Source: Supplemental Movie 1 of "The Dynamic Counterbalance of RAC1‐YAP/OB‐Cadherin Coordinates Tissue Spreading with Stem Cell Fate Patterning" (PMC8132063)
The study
The authors make spheroids of about 6000 mesenchymal stem cells (MSCs) in agarose moulds, seed them on a flat substrate, and study how the cells move, their mechanics and their fate as the tissue goes from 3D to 2D.

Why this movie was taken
It is the basic live recording used to track individual cells. No drug treatment is mentioned for it; the spheroid is probably on the stiff matrix (1 MPa), but the caption does not say so. Live nuclei are labelled with Hoechst (blue) and imaged by 3D time-lapse confocal microscopy. Thin coloured lines are cell tracks built from nuclear positions; their colour probably codes speed, as in a related figure, but no colour key is printed. Single panel, one frame every 30 min, clock printed from 0.0 to 13.5 hour. Scale bar 100 µm. The species of the MSCs is not stated.

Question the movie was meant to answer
How do individual cells in the spheroid move over time after seeding, in speed and direction, and how does this compare between positions in the spheroid?

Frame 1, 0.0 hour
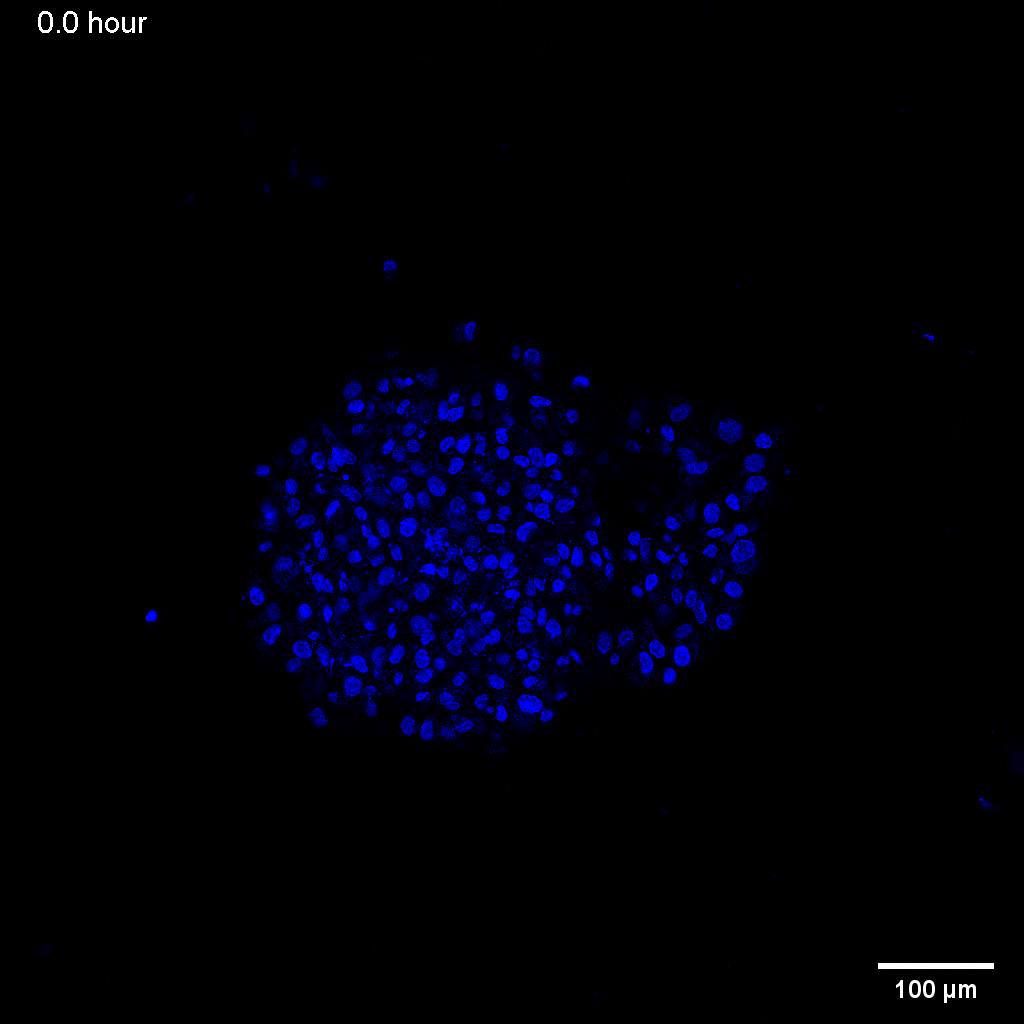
The mesenchymal stem cells here are still a compact cluster, held together mainly by one another and just meeting a flat substrate that they can grip and crawl on. Inside a spheroid, MSCs typically bind neighbours through cadherins and a self-made matrix, while actomyosin tension keeps the aggregate rounded. A substrate offers integrin adhesion sites, so cells touching it can build focal adhesions, polarise and pull outward. Spreading then depends on whether this traction overcomes cohesion and cortical tension. The experiment follows Hoechst-labelled nuclei to learn whether cells at the rim and in the interior differ in speed and direction; adhesions and cell bodies are unlabelled.

At this start, the cells form a densely packed, roughly round body about 300 µm across, joined to a looser lobe on one flank, perhaps a second aggregate or a part that has already loosened. Only a few hundred nuclei are visible of about 6000, as expected if this is a thin optical section. Nuclei at the edge show no common outward orientation, and only a few isolated cells lie beyond it, so no migrating front has formed. Small bright specks among the central nuclei may be fragments of dying cells. No tracks exist yet, so motion cannot be judged.

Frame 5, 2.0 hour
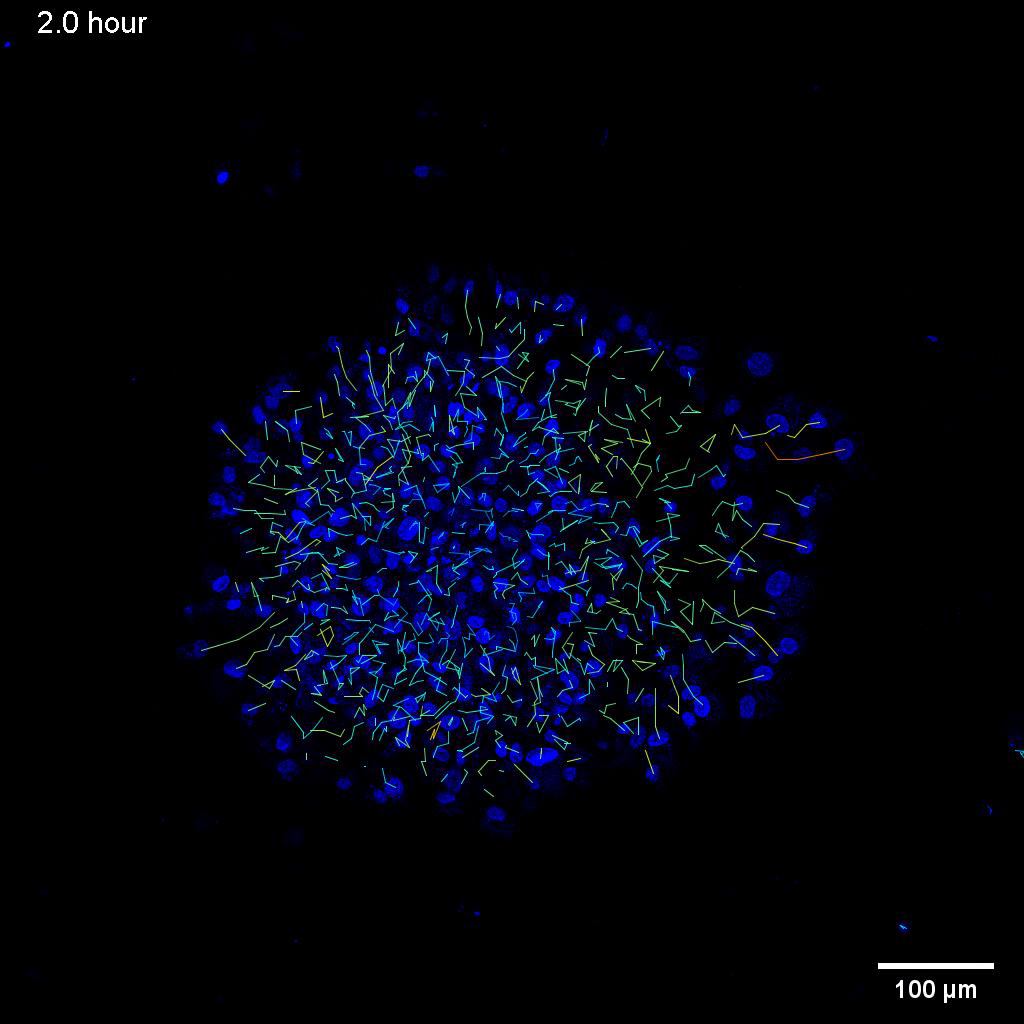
The MSCs have begun to spread outward as a connected sheet, with cells at the rim leading while those inside jostle in place. The edge moves out by roughly 30 to 75 µm on most sides within two hours, and the spread area grows by about two thirds. Rim cells leave longer, straighter tracks that point away from the centre. Interior tracks are short and zigzag, with little net direction; nuclei within about 100 µm of the centre shift only about 5 µm per half hour, against roughly 14 µm further out.

Rim cells have free substrate on one side, so they can probably polarise and pull with integrin adhesions, whereas interior cells are hemmed in by neighbours. The rim largely keeps its cohesion, probably through cell-cell contacts. Radial tracks alone do not prove crawling, because a spheroid that sags and flattens would also carry its edge outward. Unequal steps between adjacent rim cells suggest that each adds its own traction.

The looser lobe is merging with the main body as the notch between them fills, so it now behaves as part of one tissue.

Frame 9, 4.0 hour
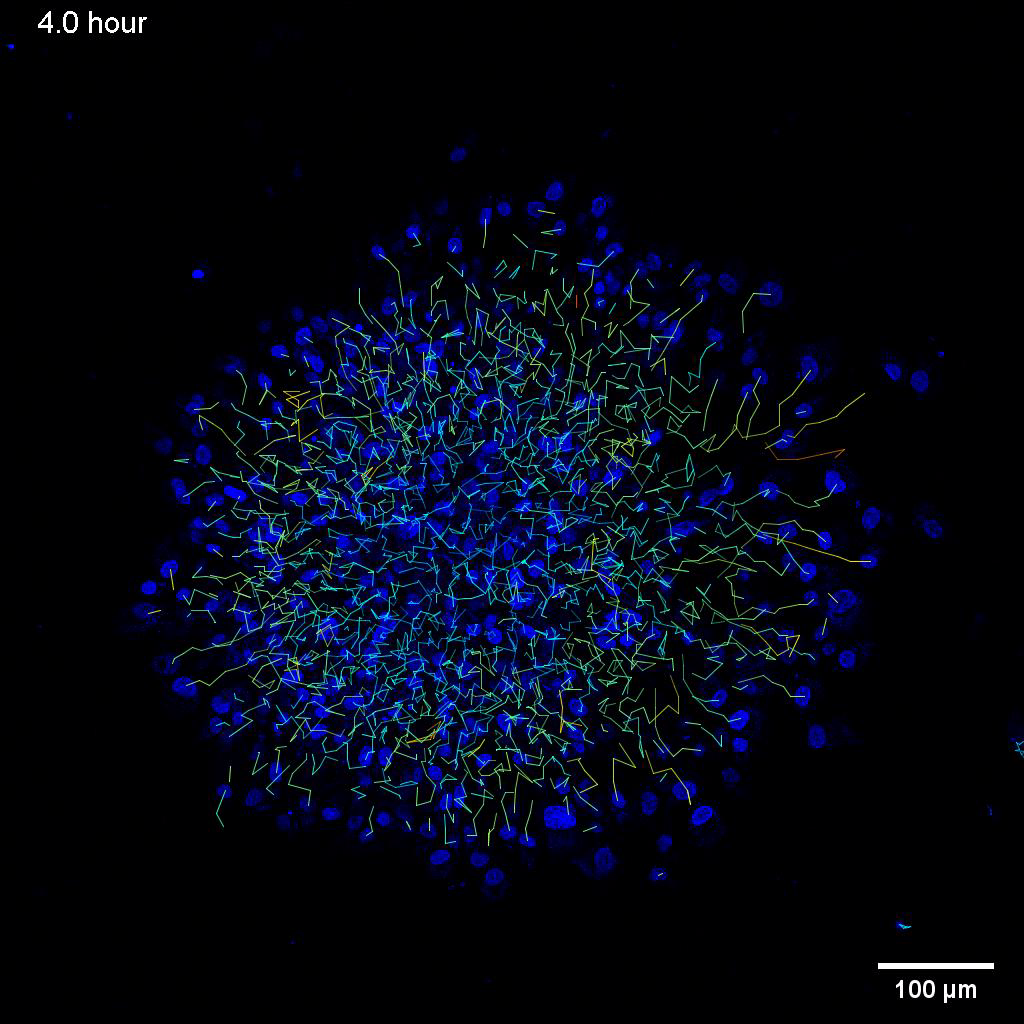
The MSCs keep spreading outward, and the tissue now shows a gradient from persistent migration at the rim to confined motion in the middle. The front advances about 30 to 75 µm in two hours, or roughly 25 µm per hour on average, with no sign of slowing. Rim tracks lengthen radially, while central tracks still fold back on themselves. Some zigzags may be neighbours mislinked in the crowded centre.

Rim nuclei are more widely spaced, and a few have moved ahead of the front on the flank of the former lobe, so cohesion is probably loosening there as traction outpaces cell-cell adhesion. The outline is rounder, which fits cells on every side moving toward free substrate.

The spread area grows by about half, and visible nuclei have risen from about 220 at the start to about 350. Four hours is too short for division to add so many, so cells from upper layers probably descend into the base, as in other aggregates, where cells enter the spreading film from the bulk (PMC5691206). The inner core thins only modestly; vertical movement cannot be seen here.

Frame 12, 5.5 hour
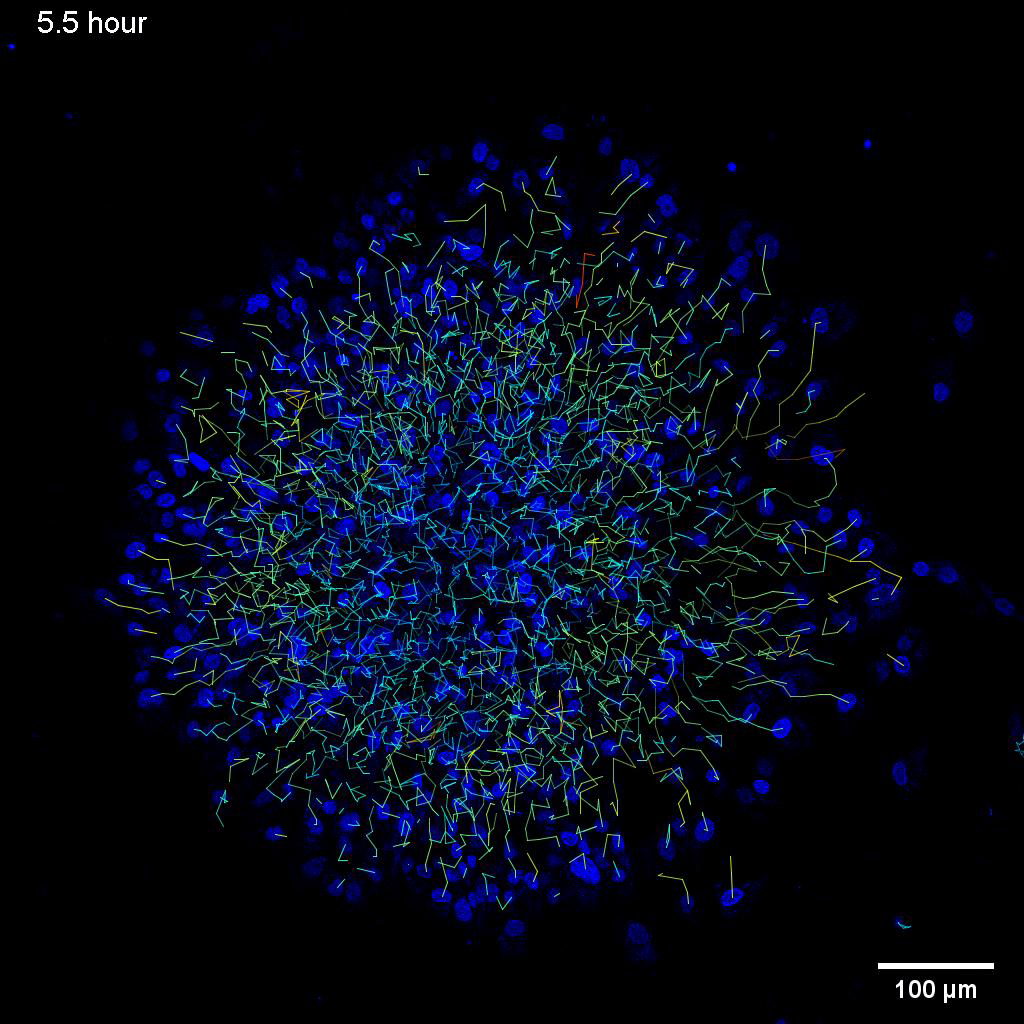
The MSC tissue keeps spreading at much the same pace, and rim cells on the flank of the former lobe escape the collective and crawl faster than the front. The edge advances about 25 µm per hour on average, and the area grows by about a quarter. A scout already beyond this rim covers roughly 90 µm in 1.5 hours, or about 60 µm per hour, and a cell just behind it nearly as much. By the end of the interval at least two cells that were at or just ahead of the rim have followed it out as a loose file. Losing neighbour contacts may remove drag, leaving each cell's own traction to set its speed.

Direction is not fixed by position alone. One rim cell that had moved outward turns along the margin and slightly back, so outward bias is probably a statistical tendency, with each cell repolarising its own protrusions. Another apparent turn is probably a linking error: the track jumps to a large, nearly stationary nucleus while the leading nucleus moves on among the scouts. Central tracks remain folded, consistent with caging.

Many leading nuclei carry no track, including the scouts, so the tracks probably understate the contrast in speed between rim and core.

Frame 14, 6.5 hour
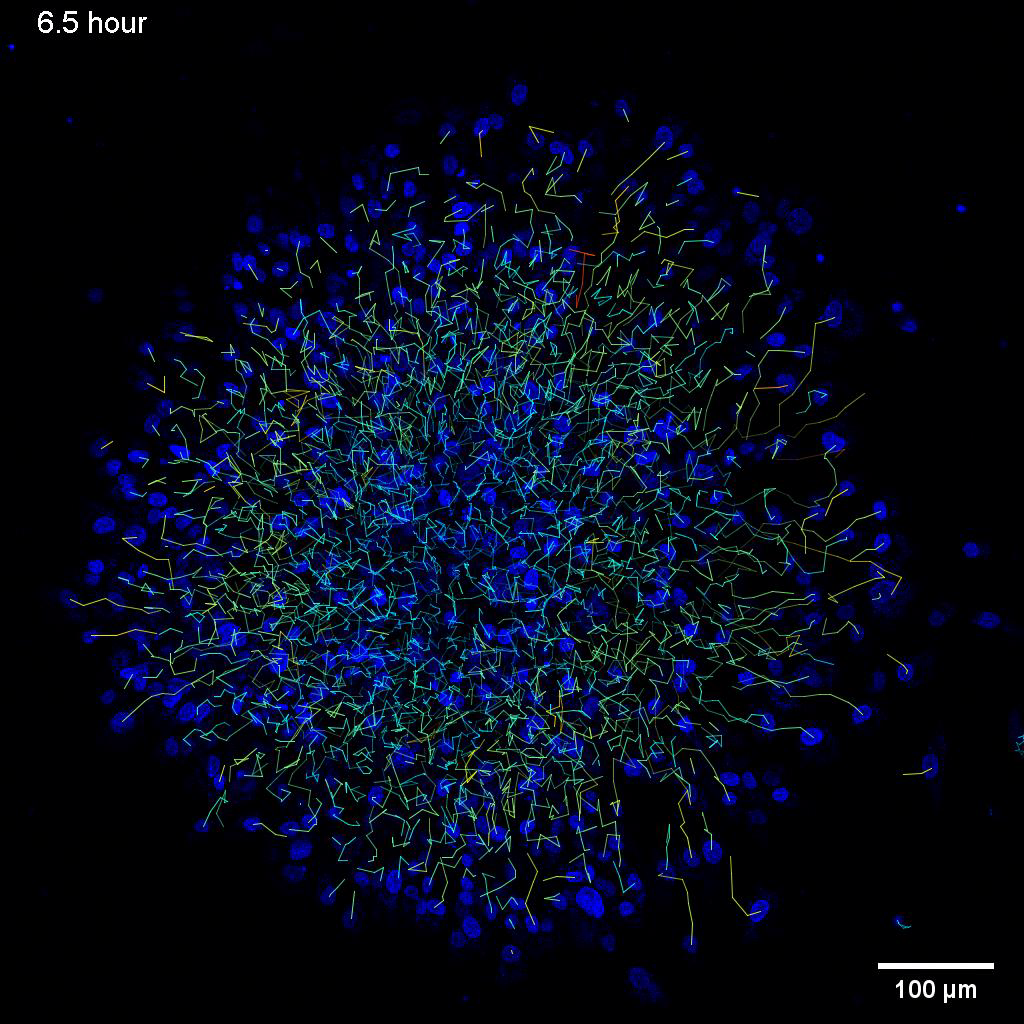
The MSC tissue keeps spreading, but its boundary advances unevenly as individual cells set different paces. Rim cells at the upper and lower boundaries commonly move outward about 20 to 40 µm in this hour, while part of the rim facing the scouts scarcely advances. Overall spread area still grows by roughly 15%, so there is no clear general slowdown.

Outward tracks now occupy a deeper belt at the lower boundary, suggesting that follower cells gain directional bias as leaders vacate space or pull on them; Hoechst cannot distinguish these causes. Core tracks remain short and folded, consistent with confinement. Nucleus-poor gaps persist behind some leaders, perhaps because cells separate faster than followers fill in, although unlabelled cell bodies could still span them.

One tracked scout travels only about 26 µm in the hour, similar to the rim, so leaving the collective does not by itself make a cell fast.

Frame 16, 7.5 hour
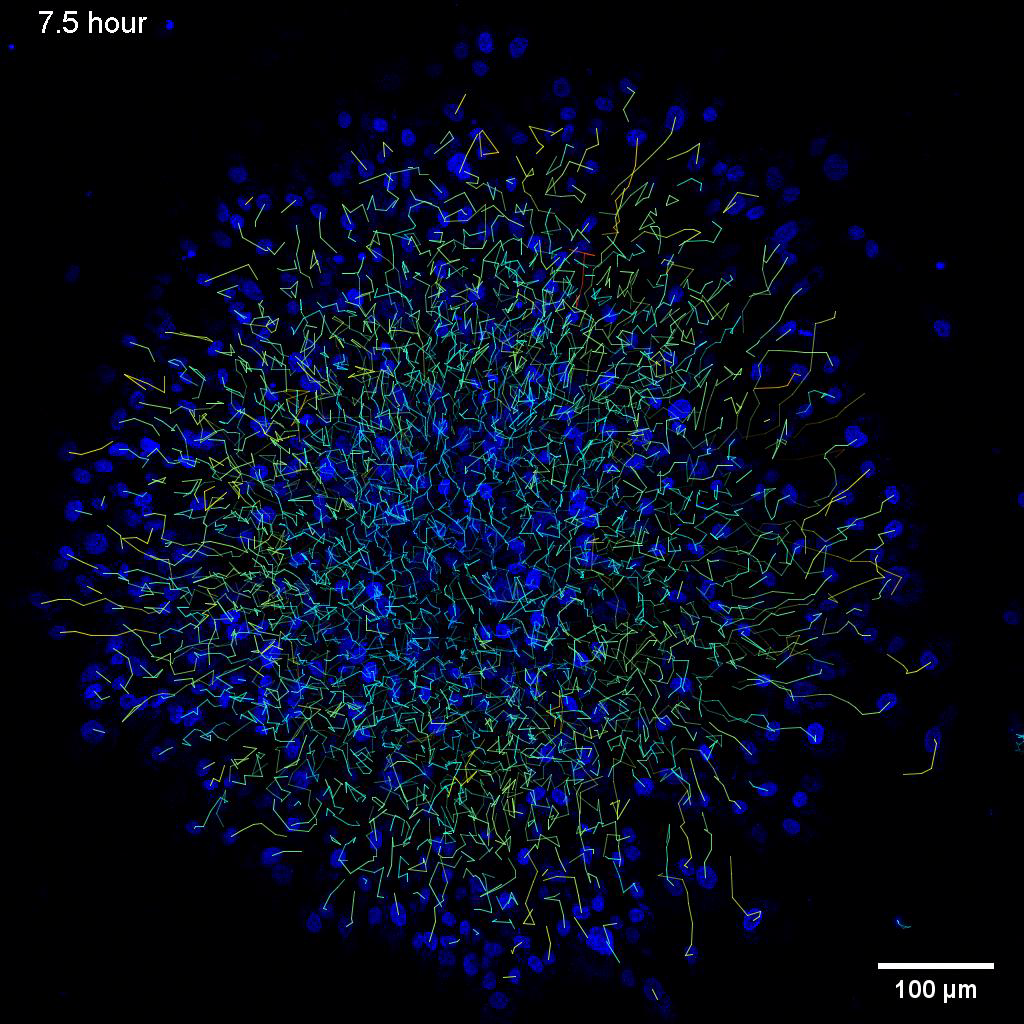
The MSC tissue keeps spreading at about its earlier pace, with large differences in speed and direction between cells in the same rim. The spread area grows by roughly another 15%. The top and bottom edges advance about 35 to 50 µm, while some tracked leaders on the flank facing the scouts gain 10 to 25 µm and a cell with a large nucleus almost stalls. An untracked cell at the upper flank moves outward about 50 µm. Such uneven advance probably reflects each cell's own cycle of protrusion, adhesion and rear release, plus varying drag from neighbours.

The tracked scout turns roughly a right angle and travels about 25 µm along the tissue margin. Beyond the crowd, it probably has little to stop it from repolarising. Another scout, off the upper flank, probably divides: a small, compact, bright nucleus is followed by two touching nuclei of equal size that then part. Migration and division can therefore probably coexist here, although this is one case and its identity between frames is not certain.

A few followers edge into the nucleus-poor gaps behind leaders, consistent with cells moving into vacated space, though the gaps largely persist. Core tracks remain folded, so the confined centre still shows little net motion.

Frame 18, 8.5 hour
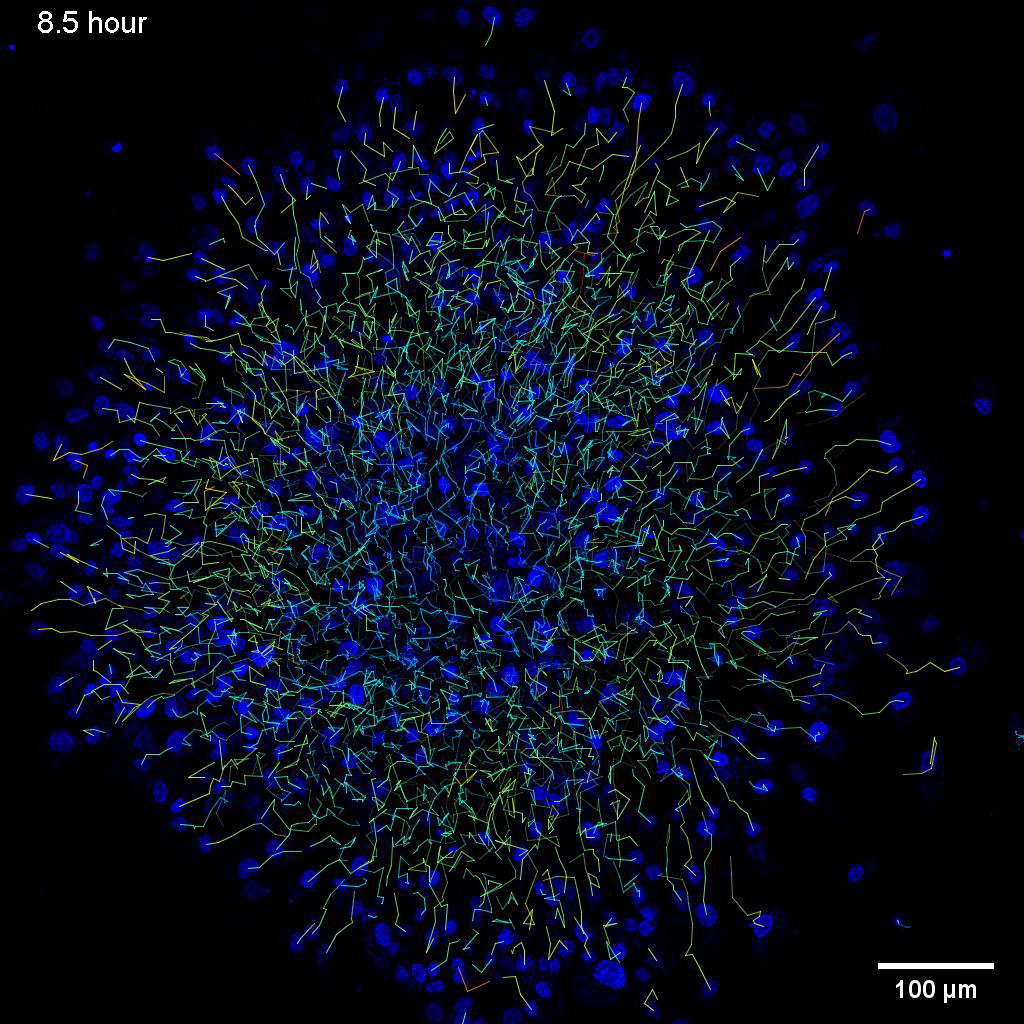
The MSC tissue keeps spreading at about its earlier pace, and slow parts of the rim are catching up, so their lag was probably temporary. Several leaders on the flank facing the scouts, which gained only 10 to 25 µm in the previous hour, now move outward about 25 to 30 µm, similar to many at the top. One rim cell on the upper part of that flank covers roughly 50 µm, while a few lower down barely move. Speeds that rise and fall like this fit protrusion and release cycles in single cells better than a fixed difference between sides of the tissue.

The tracked scout doubles back about 20 µm, nearly reversing its last step. This supports the idea that a cell away from the crowd repolarises easily, with no dense group behind it to bias it outward.

Core tracks remain folded, consistent with confinement. The fastest leaders are starting to leave the imaged field, so rim advance will be underestimated from here.

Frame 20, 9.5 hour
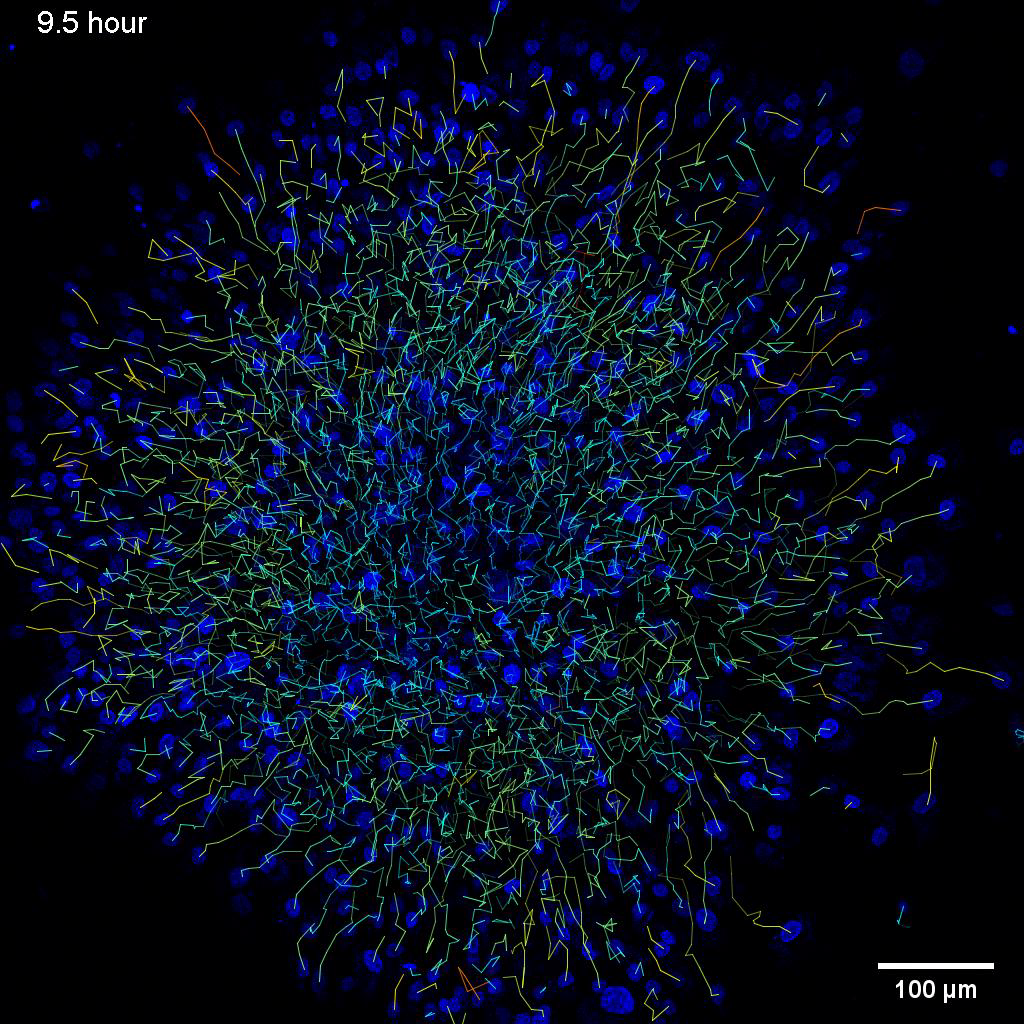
The MSC tissue is still spreading, but many tracked leaders now advance less than before, so the collective front may be starting to slow. Several at the top and on the flank facing the scouts gain only about 10 to 25 µm in the hour. Spreading lowers crowding, which could weaken the outward push, although leaders lost from the imaged field would also bias this estimate low.

Fast individuals persist. A rim cell at the upper left moves outward about 45 µm, and one ahead of the scout-facing flank covers about 40 µm. Another fast cell at the upper right goes about 30 µm but bends sharply, so speed and direction can vary separately, probably because traction and protrusion site are set independently.

The tracked scout continues in its reversed direction for about 35 µm. Isolation therefore does not mean constant turning: once repolarised, this cell held its front for over an hour. Core tracks stay folded, with little net motion.

